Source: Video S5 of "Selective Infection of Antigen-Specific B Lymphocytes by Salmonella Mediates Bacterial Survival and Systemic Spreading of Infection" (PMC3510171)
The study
The authors let primary human B cells from blood take up Salmonella typhimurium through the B cell receptor (BCR), then follow the fate of bacteria and cells in culture.

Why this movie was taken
To follow one primary B cell that has phagocytosed anti-BCR coated, GFP-expressing Salmonella, co-cultured on a monolayer of 3T3 mouse fibroblasts expressing CD40L. Live widefield microscopy at 37°C, single panel: fluorescence projected on the greyscale transmission image. Green is GFP in the bacteria. Red is Texas-Red on anti-LPS antibodies present in the medium; they can bind bacteria that the medium reaches, but not bacteria enclosed inside a cell. One image every 30 min; stated total duration 11.5 h (the file has 26 frames, slightly more than this implies). No clock or scale bar is visible in the frames seen.

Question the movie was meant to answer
Where are the bacteria relative to the B cell over time, and are they accessible to antibody in the medium at any point?

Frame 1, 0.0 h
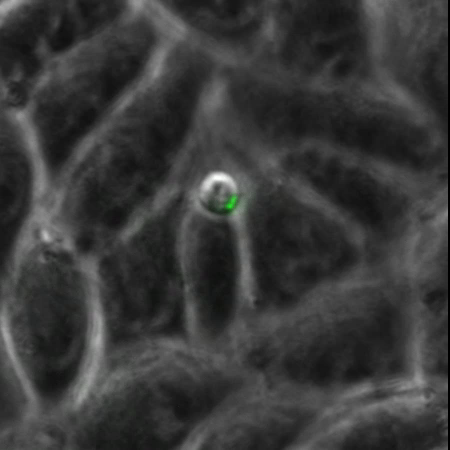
A human B cell has a small group of Salmonella closely associated with it and probably enclosed in a phagosome. The B cell is the small, rounded, refractile cell resting on much larger, spread 3T3 fibroblasts. The GFP signal is a compact patch at its edge, small enough for one or two rods, so the bacteria have kept their GFP, though this alone does not prove they are alive.

The anti-BCR coat makes these bacteria mimic a cognate antigen. Other work shows that BCR crosslinking triggers signalling and actin-driven engulfment, after which B cells process bacterial protein for MHC class II presentation to helper T cells. The fibroblasts' CD40L stands in for T-cell help, supporting B-cell survival and activation. Salmonella can resist killing inside vacuoles, so the bacteria could be degraded, persist, multiply or get out.

The anti-LPS antibody tests these outcomes, because it can label only bacteria that the medium reaches. No Texas-Red is visible on the bacteria now, which fits enclosure. A widefield projection cannot by itself separate bacteria inside the cell from bacteria on its surface, and antibody binding might also be too early or weak to see. The B cell's smooth, bright outline suggests it is intact.

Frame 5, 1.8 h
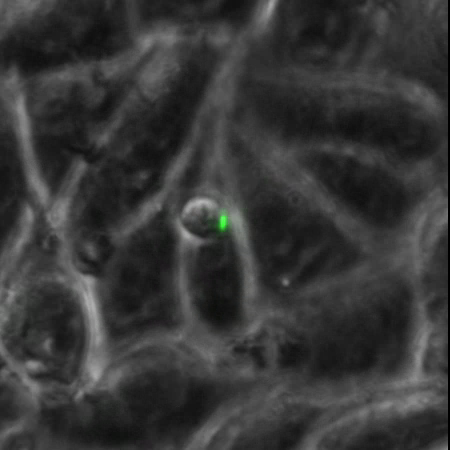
The B cell is moving slightly on the fibroblasts and carrying its Salmonella with it, with no sign yet that antibody can reach them. The cell stays almost in place at first, then shifts by about half its diameter in the last half hour and becomes slightly oval. The GFP patch moves from the cell's edge to overlie its body, then returns to the edge, ending on the flank and slightly to the rear of the latest movement. The bacteria are probably in a phagosome being repositioned by the cytoskeleton, although rotation of the cell could produce the same pattern, and one short shift cannot show that they sit in a uropod-like rear.

The patch now lies at or slightly beyond the visible body, so thin cytoplasm may still cover it, or it may be at the surface or emerging. The absence of Texas-Red favours enclosure but cannot exclude recent exposure. GFP persists without a clear increase in patch size, giving no evidence of multiplication or complete degradation. The B cell's outline remains intact, arguing against lysis.

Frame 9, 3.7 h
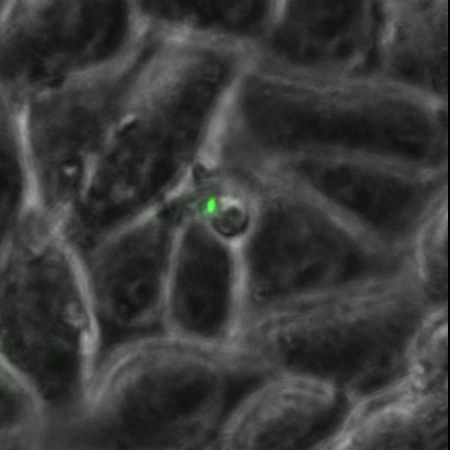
The B cell keeps its Salmonella while the bacteria swing about half a turn around it. The GFP patch goes from one side, round the rim, to the opposite side within about an hour, then stays there. The cell ends about three-quarters of a diameter from where it began, away from the patch, so the bacteria now trail. This fits a phagosome held toward the cell's rear, although whole-cell rotation or bacteria tethered to the surface would look similar.

From about 2.8 h a very faint Texas-Red trace appears, strongest at 3.2 h. It sits on the B cell's bright rim beside the patch and does not follow the GFP rod, so it may be a little antibody-bound LPS on the cell or only background. It does not show that the bacteria are exposed. The rod itself stays unlabelled although it now lies at or beyond the visible edge of the cell, so protrusion alone does not expose it; a thin layer of cytoplasm or membrane probably still covers it. The patch remains compact, with no clear multiplication. The B cell looks less refractile at the end, perhaps flattening or shifting in focus, but it keeps a defined outline and shows no lysis.

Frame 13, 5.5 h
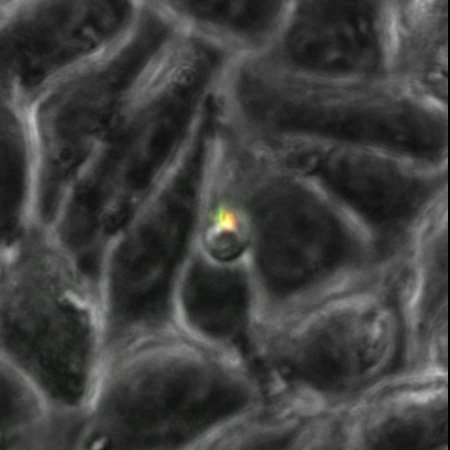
The Salmonella become accessible to antibody in the medium while their B cell still looks intact. At 4.1 h the GFP patch overlies the cell's edge without Texas-Red on it. By 4.6 h the rod lies beyond the cell's visible edge and carries Texas-Red along its whole length, at roughly a quarter of the 5.5 h signal; the label is about two-thirds of that signal at 5.1 h. Exposure therefore began between 4.1 and 4.6 h, and antibody built up over about an hour. Antibody was present throughout, and rods at the cell's edge stayed unlabelled for hours, so protected bacteria probably became exposed, by fusion of their vacuole with the plasma membrane or opening of the membrane covering them. Slow labelling of surface-bound bacteria seems less likely. Non-lytic expulsion that leaves the host cell intact is known for fungi in macrophages (PMC3430864).

The B cell keeps its round, refractile outline, which argues against gross lysis, though local membrane damage remains possible. The bacteria stay attached. At 5.1 h the part farthest from the cell is mainly GFP, and by 5.5 h only a small fringe is, so a few bacteria may still be shielded, although movement between channel exposures could offset the signals. The patch is broader and partly split, fitting several bacteria spreading apart or early multiplication.

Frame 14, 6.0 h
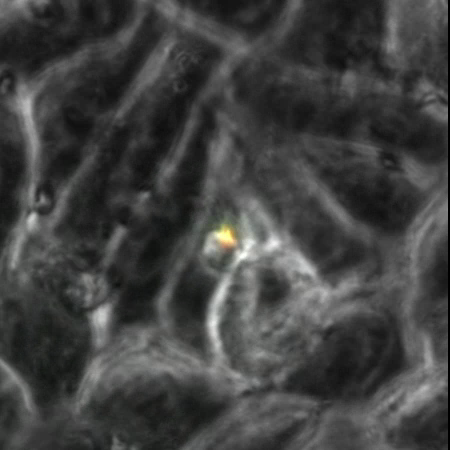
The Salmonella are now accessible to antibody over essentially the whole visible cluster and remain attached to the B cell. Texas-Red overlaps nearly all the GFP, and only a faint GFP fringe is left. The Texas-Red signal is no stronger overall than at 5.5 h, so labelling has probably levelled off; antibody reaching a last shielded rod and a turn of the cluster that hides it would both look like this. The cluster covers about the same area as before, so it neither supports nor excludes early multiplication. Persisting GFP shows that exposure has not destroyed the bacteria.

The B cell shifts by about a third of its diameter, with the bacteria still on its trailing side. It looks smaller and its outline is fainter, so it may be changing shape, sinking out of focus or becoming damaged; one frame cannot show lysis.

A large granular cell with a thick, bright margin now presses up to the B cell. It may be a neighbouring fibroblast contracting, or a loose, rounded cell lying on the layer, like those that crossed the field between 0.5 and 2.3 h. It may push the B cell, but no bacterial transfer to it is visible.

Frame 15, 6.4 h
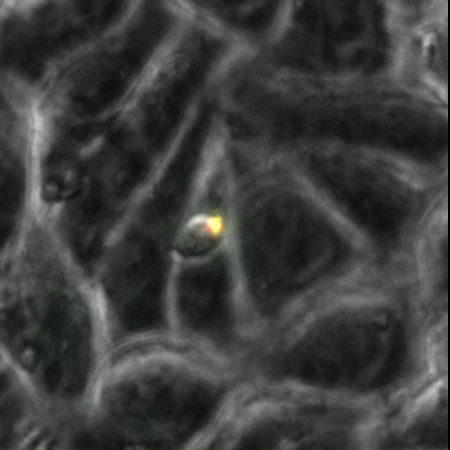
The B cell remains intact while carrying antibody-accessible Salmonella at its edge, so exposure of the bacteria has not been followed by visible lysis. The cell now has a sharp, continuous outline and is larger and more oval than at 6.0 h, so its smaller, fainter appearance then was probably a temporary shape or focus change rather than damage.

The B cell has moved a little over half a diameter, and the bacteria sit at one end of its long axis, roughly to the side and rear of that movement. This fits a polarised, crawling cell but does not prove a uropod. Texas-Red still overlaps nearly all the GFP in a compact cluster, so the bacteria have neither dispersed nor clearly multiplied, and they remain tethered to the B cell or partly embedded in its surface.

The large granular cell beside it has gone, and the fibroblasts' borders lie almost where they did at 5.5 h. A loose cell that passed over the layer explains this more simply than a fibroblast that contracted and fully respread within an hour, though either is possible. It may have nudged the B cell, and no bacteria went with it.

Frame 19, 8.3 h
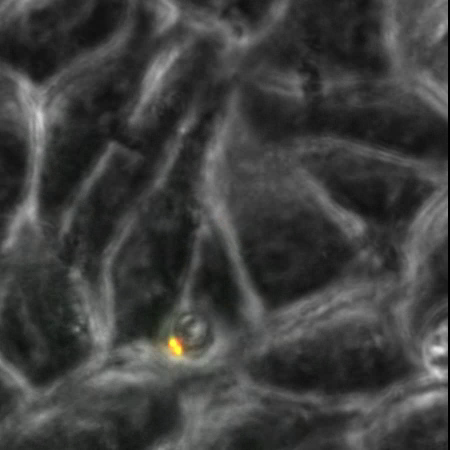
The B cell now migrates over the fibroblast layer with its antibody-accessible Salmonella still attached. It travels about two cell diameters in 2 h, its most sustained movement so far, and reaches a fibroblast margin. Its outline stays continuous, so it has remained motile and apparently intact for about 3 h after the bacteria became clearly labelled.

The bacteria trail until 7.4 h, when they form a short, rod-like patch just outside the cell's edge. At 7.8 h they overlie its forward half, and by 8.3 h they protrude at its front flank. This swing weakens the idea of a fixed, uropod-like rear and favours surface tethering with cell rotation or membrane flow. Anti-BCR coat still gripping surface BCR could be the tether.

Texas-Red persists, but bound antibody would also remain after re-engulfment, so it cannot exclude that at 7.8 h. The final two-lobed patch could be two rods or one dividing, without clear growth in number. No transfer to the fibroblast is visible.

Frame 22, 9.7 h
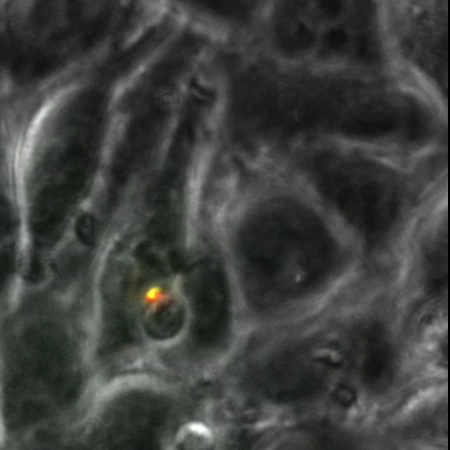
The B cell pauses for about an hour, then moves again with its antibody-labelled Salmonella still attached. It stays nearly in place until 9.2 h while the bacteria slide a short way around its edge and back, then shifts by about two-thirds of a diameter as they swing about a quarter turn to its leading side. This further supports a mobile attachment, by surface tether or whole-cell rotation, over a fixed rear position.

At 9.7 h the outer part of the patch is GFP-rich while Texas-Red spreads over the B cell's edge, but none of the GFP lacks Texas-Red and the offset is no larger than at 5.1–6.0 h. This argues against a new, unlabelled bacterium; movement between exposures or orientation explains it. Texas-Red now covers a wider area than GFP, where the two were close to equal around 6 h. More bound antibody, or antibody-bound LPS spreading onto the B cell, could cause this, and so could blur.

At 8.7 h a separate faint speck with GFP and Texas-Red side by side appears near the edge of the field, far from the cell, and is gone by 9.2 h. Other labelled bacteria or fragments therefore probably drift through this culture.

The bacteria show no clear increase in number. The B cell turns darker and less refractile from 9.2 h, probably through a change in focus or shape; its sharp rim and continued movement argue against lysis.

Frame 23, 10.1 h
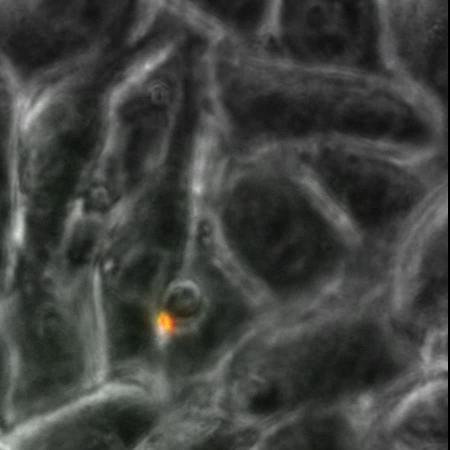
The B cell keeps crawling and its antibody-labelled Salmonella are again at its rear. The cell shifts by a little over half its diameter while the bacteria swing roughly a quarter turn or slightly more around its edge, from the leading side to the side opposite the movement. Such repeated changes of position fit a mobile surface attachment or rotation of the whole cell. A short bright streak extends beyond the bacteria, away from the cell; it could be a trailing membrane process holding them, but also a fibroblast edge.

GFP and Texas-Red overlap closely in one compact cluster, so the small mismatch at 9.7 h was not a lasting separation. The total GFP and its balance with Texas-Red are about the same as at 9.7 h, so this step gives no new sign of bacterial damage.

The B cell's rim remains defined, arguing against lysis, and the surrounding fibroblasts shift their margins without visibly taking the bacteria.

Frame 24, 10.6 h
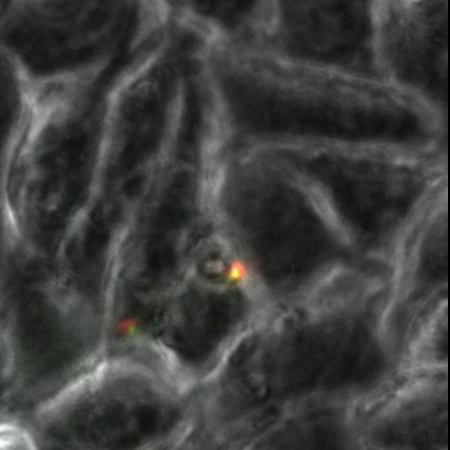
The B cell moves on with most of its antibody-accessible Salmonella while a second, dimmer GFP and Texas-Red spot appears more than two cell diameters away, near a fibroblast margin. The spot lies less than one diameter from where the bacteria were at 10.1 h, and the attached cluster has dimmed by about a fifth in both channels, so the cell may have shed a labelled bacterium or fragment. The cluster's brightness varies as much between other frames, however, and a similar loose speck crossed the edge of the field at 8.7 h, so the spot could equally have drifted in from elsewhere. Its GFP and Texas-Red lie side by side, as they did in that speck, which fits a loose object moving between exposures. Apparent contact with the fibroblast does not show uptake.

The B cell has moved slightly more than one diameter away from this spot. Its remaining bacteria have swung over a quarter turn to its flank, again favouring a mobile attachment or cell rotation. They are still labelled, with a faint GFP-rich fringe that movement between exposures could explain. The cell's centre looks granular and its rim less crisp, possibly from focus or early damage, but it shows no clear lysis.

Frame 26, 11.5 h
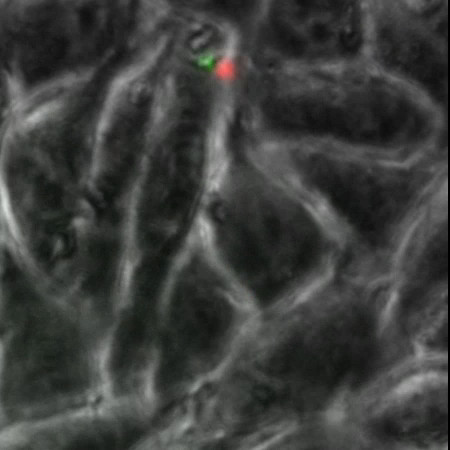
The B cell probably pauses, then makes its fastest move so far, taking its *Salmonella* along. Until 11.0 h it stays nearly in place while the labelled bacteria swing almost half a turn around its rim, consistent with mobile tethering or whole-cell rotation. By 11.5 h, a small refractile cell with the GFP beside it lies about six diameters away, near fibroblast margins. With 30 min between frames, its identity rests partly on those bacteria, so transfer to another cell is possible, and the cell could have crawled there or come loose and drifted.

GFP and Texas-Red are now fully separate, about half a cell diameter apart, and GFP is some 40% weaker than at 11.0 h. Fast movement between exposures could cause the gap, and a focus change the dimming, but so could shed antibody-bound LPS beside a less-labelled bacterium. The gap does not show re-engulfment, since bound antibody would remain.

The distant spot seen at 10.6 h is gone by 11.0 h, so it was loose or only briefly in focus; this does not decide whether the B cell shed it. No obvious lysis or bacterial multiplication is visible.

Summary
A primary human B cell has taken up anti-BCR coated Salmonella as antigen, and medium antibody reports whether the bacteria are exposed. At 0.0 h a compact GFP patch lies at the cell's edge without Texas-Red, fitting enclosure in a phagosome. The B cell stays near its starting point for hours while the patch changes position around it. At 1.8–3.7 h the rod lies at or beyond the visible edge, yet stays unlabelled; a faint Texas-Red trace from about 2.8 h sits on the cell's rim rather than on the bacteria. At 4.6 h Texas-Red covers the whole rod weakly, and it rises to a plateau by 5.5–6.0 h. The vacuole probably fused with the plasma membrane or its covering membrane opened. At 6.4 h the B cell has a continuous outline, and it later crawls, about two diameters between 6.4 and 8.3 h, with labelled bacteria attached. Loose labelled specks appear at 8.7 and 10.6 h, of unknown origin. By 11.5 h the probable same cell lies about six diameters away, with GFP and Texas-Red separated. I saw no clear lysis, large bacterial multiplication or transfer to fibroblasts.

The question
The movie answers the question partly. Accessibility is clear: the bacteria are unlabelled at 0.0–4.1 h, weakly labelled along the rod at 4.6 h, and almost fully labelled by 5.5–6.0 h, so the medium first reaches them between 4.1 and 4.6 h. Their position is less certain. They start within or against the B cell and later sit at its rim, as at 6.4 and 10.1 h. Exit from an intact B cell is the best reading, because antibody was there from the start and label then built up within about an hour. Widefield projection cannot exclude bacteria held at the surface under some cover, or a leaky membrane. Persistent Texas-Red cannot exclude re-engulfment, and the final frame leaves cell identity uncertain.

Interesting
1. Exposed bacteria stay attached yet swing around the B cell's rim, leading or trailing its movement. A mobile BCR tether or cell rotation could explain this. The pattern is fairly certain, the mechanism is not. Label BCR and a fixed surface marker, image faster, and test a cleavable coat.

2. GFP and Texas-Red separate by about half a cell diameter at 11.5 h, far more than the small offsets seen on the attached cluster earlier. The B cell might strip antibody-bound LPS from bacteria. Confidence is low, because movement between exposures could do this, and the loose specks at 8.7 and 10.6 h show similar splits. Image both channels simultaneously and label LPS independently.

3. The bacterial cluster does not expand over 11.5 h. Its GFP rises about one and a half times by 5–6 h, as the patch broadens, then falls back; one division or a change of focus could explain that. In the same study's movie of bacteria growing after excretion (Video S6), GFP area rises about sixfold in about 3 h. Other work found Salmonella surviving in primary B cells without replicating (PMC2946406), but dormant or dead bacteria with stable GFP remain possible here. Confidence is moderate for no large expansion, low for the cause. Use a dilution reporter for division, a viability dye, and colony counts from sorted B cells.

